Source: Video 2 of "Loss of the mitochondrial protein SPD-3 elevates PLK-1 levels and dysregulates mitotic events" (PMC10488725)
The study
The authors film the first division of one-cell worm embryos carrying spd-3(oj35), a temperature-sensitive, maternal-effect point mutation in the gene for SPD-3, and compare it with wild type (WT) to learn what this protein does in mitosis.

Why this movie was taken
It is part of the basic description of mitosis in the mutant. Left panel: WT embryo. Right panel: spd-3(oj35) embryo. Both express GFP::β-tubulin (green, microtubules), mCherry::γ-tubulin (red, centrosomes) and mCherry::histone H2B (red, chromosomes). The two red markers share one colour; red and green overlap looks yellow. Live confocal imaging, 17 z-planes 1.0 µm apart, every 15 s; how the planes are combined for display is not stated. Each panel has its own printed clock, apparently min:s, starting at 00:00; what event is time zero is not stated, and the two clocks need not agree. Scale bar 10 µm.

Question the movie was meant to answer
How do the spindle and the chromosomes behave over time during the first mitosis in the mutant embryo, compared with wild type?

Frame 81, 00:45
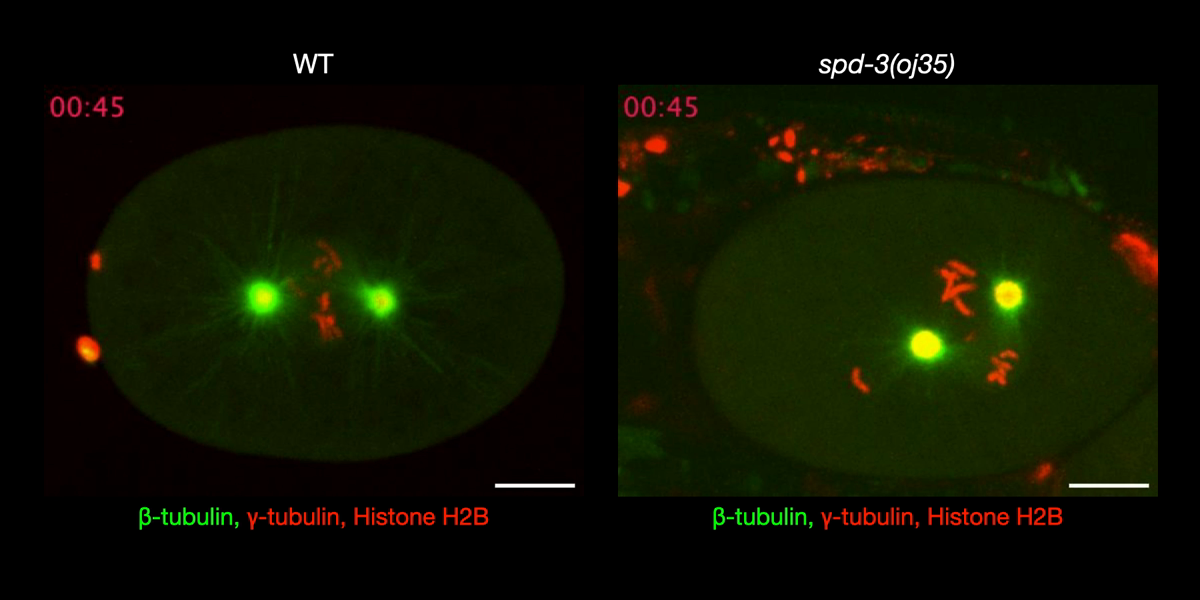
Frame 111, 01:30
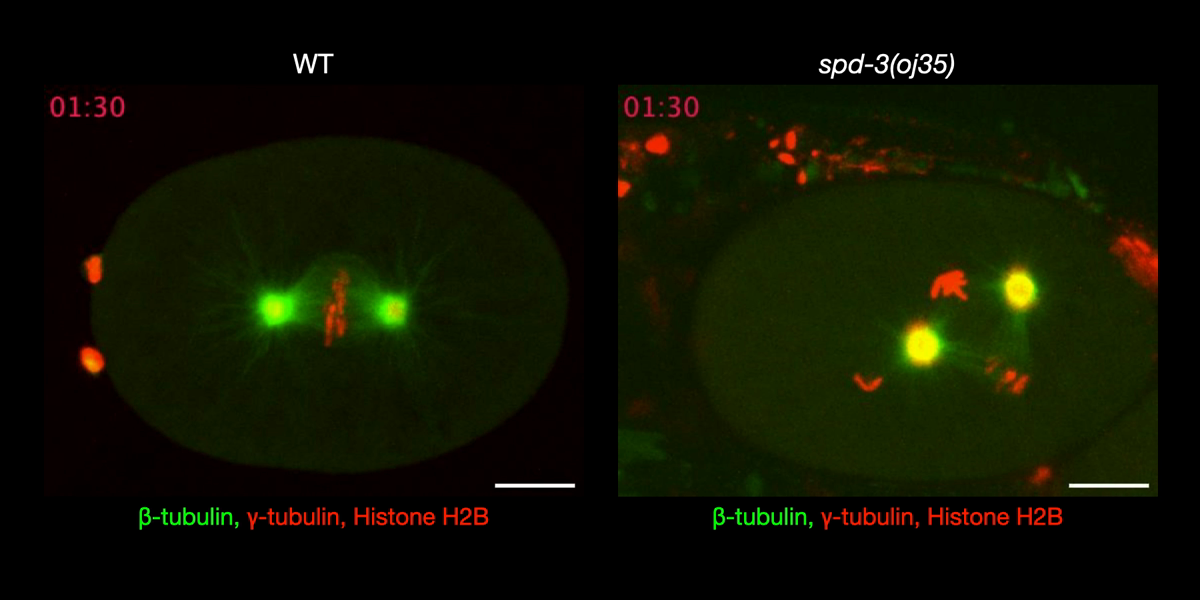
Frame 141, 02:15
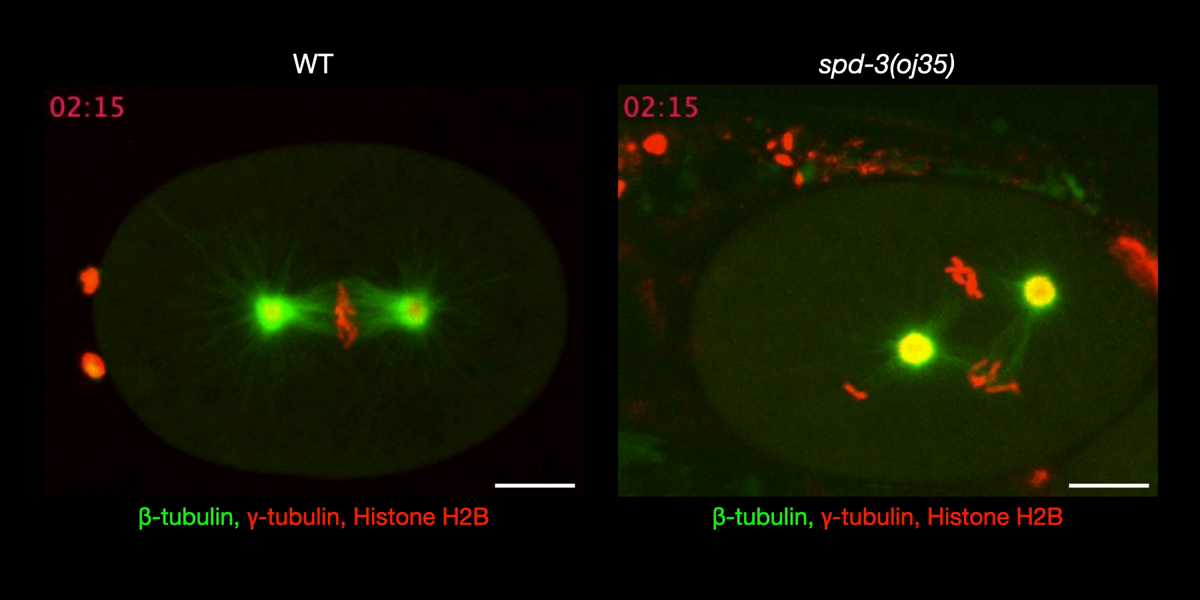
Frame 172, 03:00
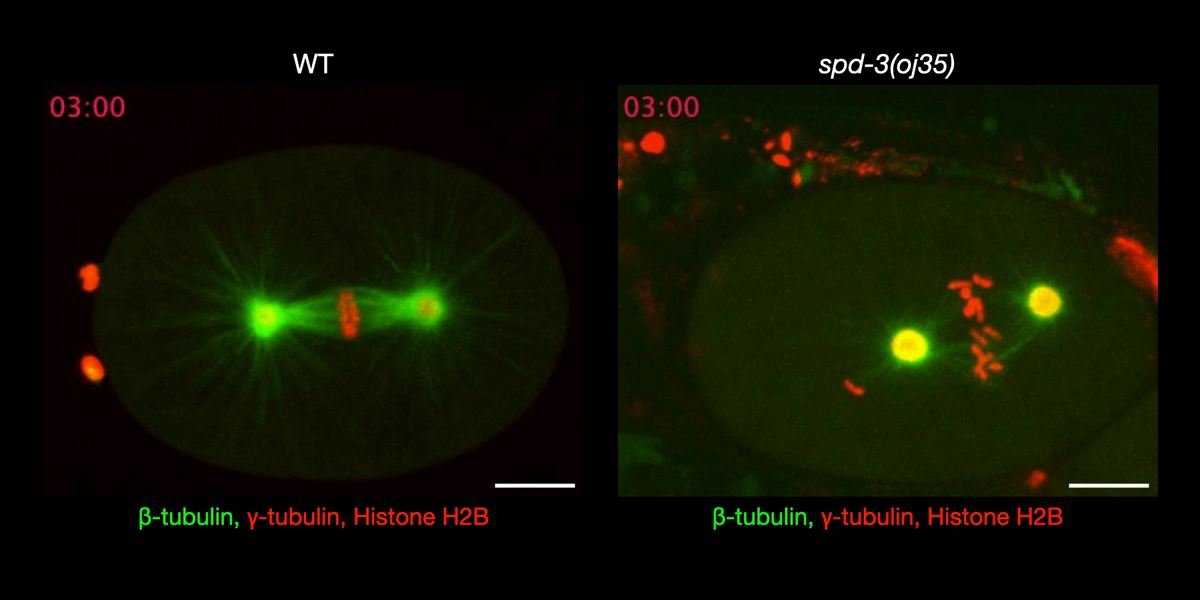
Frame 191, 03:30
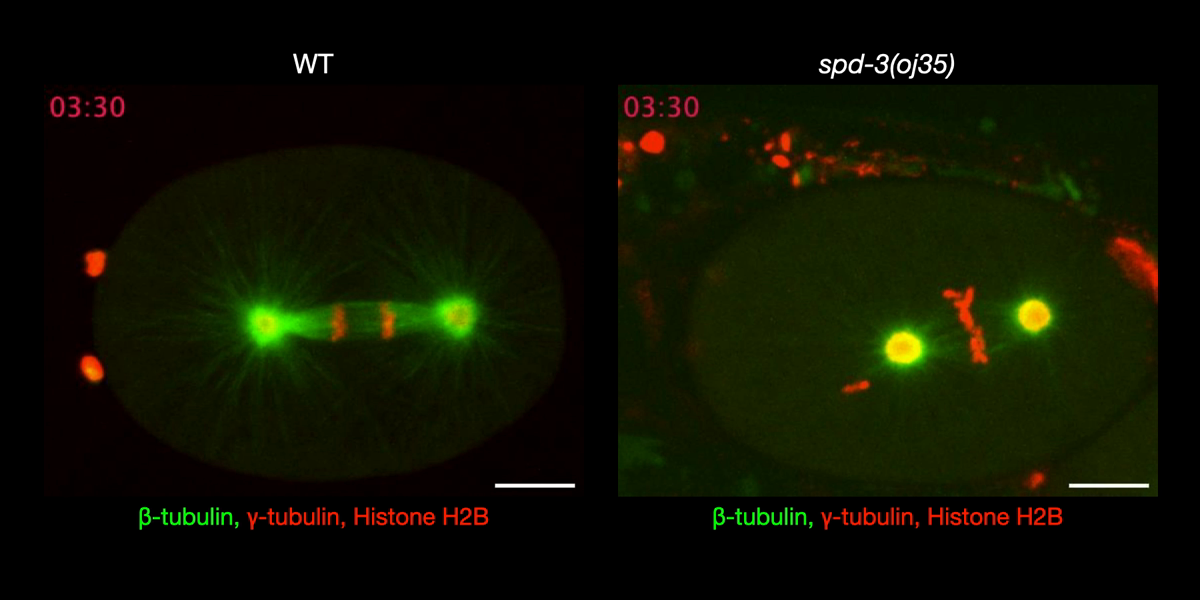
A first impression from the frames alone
Two side-by-side half-filled spindles share one pair of poles, around a microtubule-poor core. Seen: from about 01:15 to 02:45 fibers bow outward from each pole to a chromosome group on either side, leaving a core with little tubulin and no chromosomes; at 03:00 the core fills and the groups become one column. Known: zygotes of some species assemble dual spindles, and in worms membrane between the pronuclei must be removed for parental genomes to mix. Inference: a leftover barrier, such as double nuclear envelope or lamina between the pronuclei, could keep the core empty after the outer envelopes leak. The alternative is simple geometry: chromosomes beside a tilted axis organise their own fibers and there is no barrier.

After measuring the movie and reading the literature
Parental chromosomes start far apart in mutant spindle
In this worm mutant the egg and sperm chromosomes first sit on opposite outer sides of one spindle with few microtubules between them; the membrane between the two nuclei is real, but normal embryos have it too without the gap, and the paper already reports the arrangement.

What could not be tested comes first: no movie shows tubulin and membrane together, and only one mutant tubulin movie was available, so the core claim rests on 1 of 1.

A worm zygote brings egg and sperm chromosomes onto one spindle while they still sit in two membrane-wrapped pronuclei. Here the two sets first lie on opposite sides of the pole axis, both linked to the same poles, so the spindle looks like an open diamond. The gap grows from 36 to about 83 px (10 um) at 01:30 and closes by 03:00.

The 'microtubule-poor core' needs correcting. From 01:00 to 01:30 the middle holds a haze 1.2-1.3 times cytoplasm. Only at 02:00-02:45 is it at cytoplasm level (about 38) while the side bundles stay at 50-66. Exclusion is not shown. WT tubulin peaks near the axis throughout. The EBP-2 movie shows no trough, at an unmatched stage.

Is a leftover barrier responsible? A membrane septum lies between the mutant sets in 2 of 2 membrane movies. But WT has one in 2 of 2, and its chromosomes come to within 7-28 px of each other across it, against 59-95 in the mutant. In both mutant movies the sets close in while most septum signal remains, though it does weaken. Lamin is mostly gone while the sets are still apart. In lamin mutants the barrier persists, yet 7 of 12 embryos align.

Tilt alone is also doubtful, with mixed evidence. For it: checkpoint RNAi steepens the axis to 51-66 degrees and only 25% form plates. Against it: plk-1(RNAi) abolishes the distant placement (0 of 6 against 11 of 11) with the tabulated angle unchanged at 22.8 degrees, though the text says positioning improved. In the one plk-1(RNAi) mutant of Fig S11B the septum is present, the axis steep, and the chromosomes lie near the septum.

The best account is two ordinary envelope compartments whose chromosomes sit at the outer edges under excess PLK-1; fibres follow them and the middle empties (inference, about 80%). How PLK-1 acts is untested; the authors suggest kinetochore attachment.

The finding is in the source paper: a 'transient diamond-shaped spindle configuration', cited to this movie, measured and scored in Figs 1B-D and 2. Left over are the timing of tubulin loss and the septum argument. A decisive test would image tubulin with NPP-22 in oj35, with and without plk-1(RNAi).

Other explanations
(1) Leftover lamina or envelope barrier causes the spacing: 10-15%. For: septum present 2 of 2; NE scission 228 against 179 s after NEBD (Fig 4F); septum weakens as groups approach. Against: WT septum without separation 2 of 2; LMN-1 between the groups falls from peak 225 to 36 by frame 125 with the groups still 40 px apart, 1 of 1; Fig S11B; lmn-1 8A zygotes keep the barrier yet 7/12 align. It may still keep genomes unmixed.
(2) Tilted-axis geometry as sole cause: about 10%. For: groups join as the axis rotates; checkpoint RNAi in oj35 raises the angle to 51-66 degrees and only 25% form plates, so tilt and failed joining go together (Fig 2E). ima-2(RNAi) lowers both angle (3.9) and SDC (16.7%). Against: plk-1(RNAi) leaves 22.8 +/- 13.4 degrees with SDC 0 of 6 (the text says spindle positioning was also prevented, so text and table disagree); rab-5(RNAi) angle falls to 13.4 with SDC still 4 of 4; ETC depletions misalign without SDC.
(3) Fibres in another z-plane: 5-10%; unlikely if the movie is a projection like Figs 1D and 2A, not excluded.
(4) Generally weak microtubules: growth slower (0.51 against 0.61 um/s), comets more numerous; does not explain a central hole.
(5) True dual spindles as in mammals: not supported; one pair of poles.

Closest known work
Nearest: PMC10488725 (source, opened): same embryo, arrangement named, measured and counted. Left over: timing of tubulin loss in the core, and the argument that the septum is insufficient. 
PMC7544505 (opened): PLK-1 lamina disassembly needed for the membrane gap; lmn-1 8A keeps the barrier. Same: septum between parental sets on one spindle. Differs: 7/12 align; no diamond in the passages read. 
PMC8956289 (opened): remnant membranes persist between parental chromosomes in normal mitosis until scission 10-40 s before anaphase. Same: WT septum. Differs: no spd-3. 
PMC10355831 and PMC8563290 (abstract openings only): NPC disassembly by PLK-1; dual spindles in bovine zygotes, unlike the one pole pair here.

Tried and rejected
Could not be run: tubulin and membrane in one embryo; a second oj35 tubulin movie (file V4 plays the EBP-2 movie and the movie limit was used). First profile script failed, rerun as 14. LMN-1 two-cluster split unreliable after frame 135, not used. WT SP12 values were cut in a check, rerun in a check. EBP-2 bisector shows no central trough in mutant (centre 13-17 against 4 outside) or WT; stage unmatched, so this went against a hole but cannot refute it. V1 me85 shows no comparable mitosis. A check gaps from frame 172 measure the stray chromosome and are ignored.

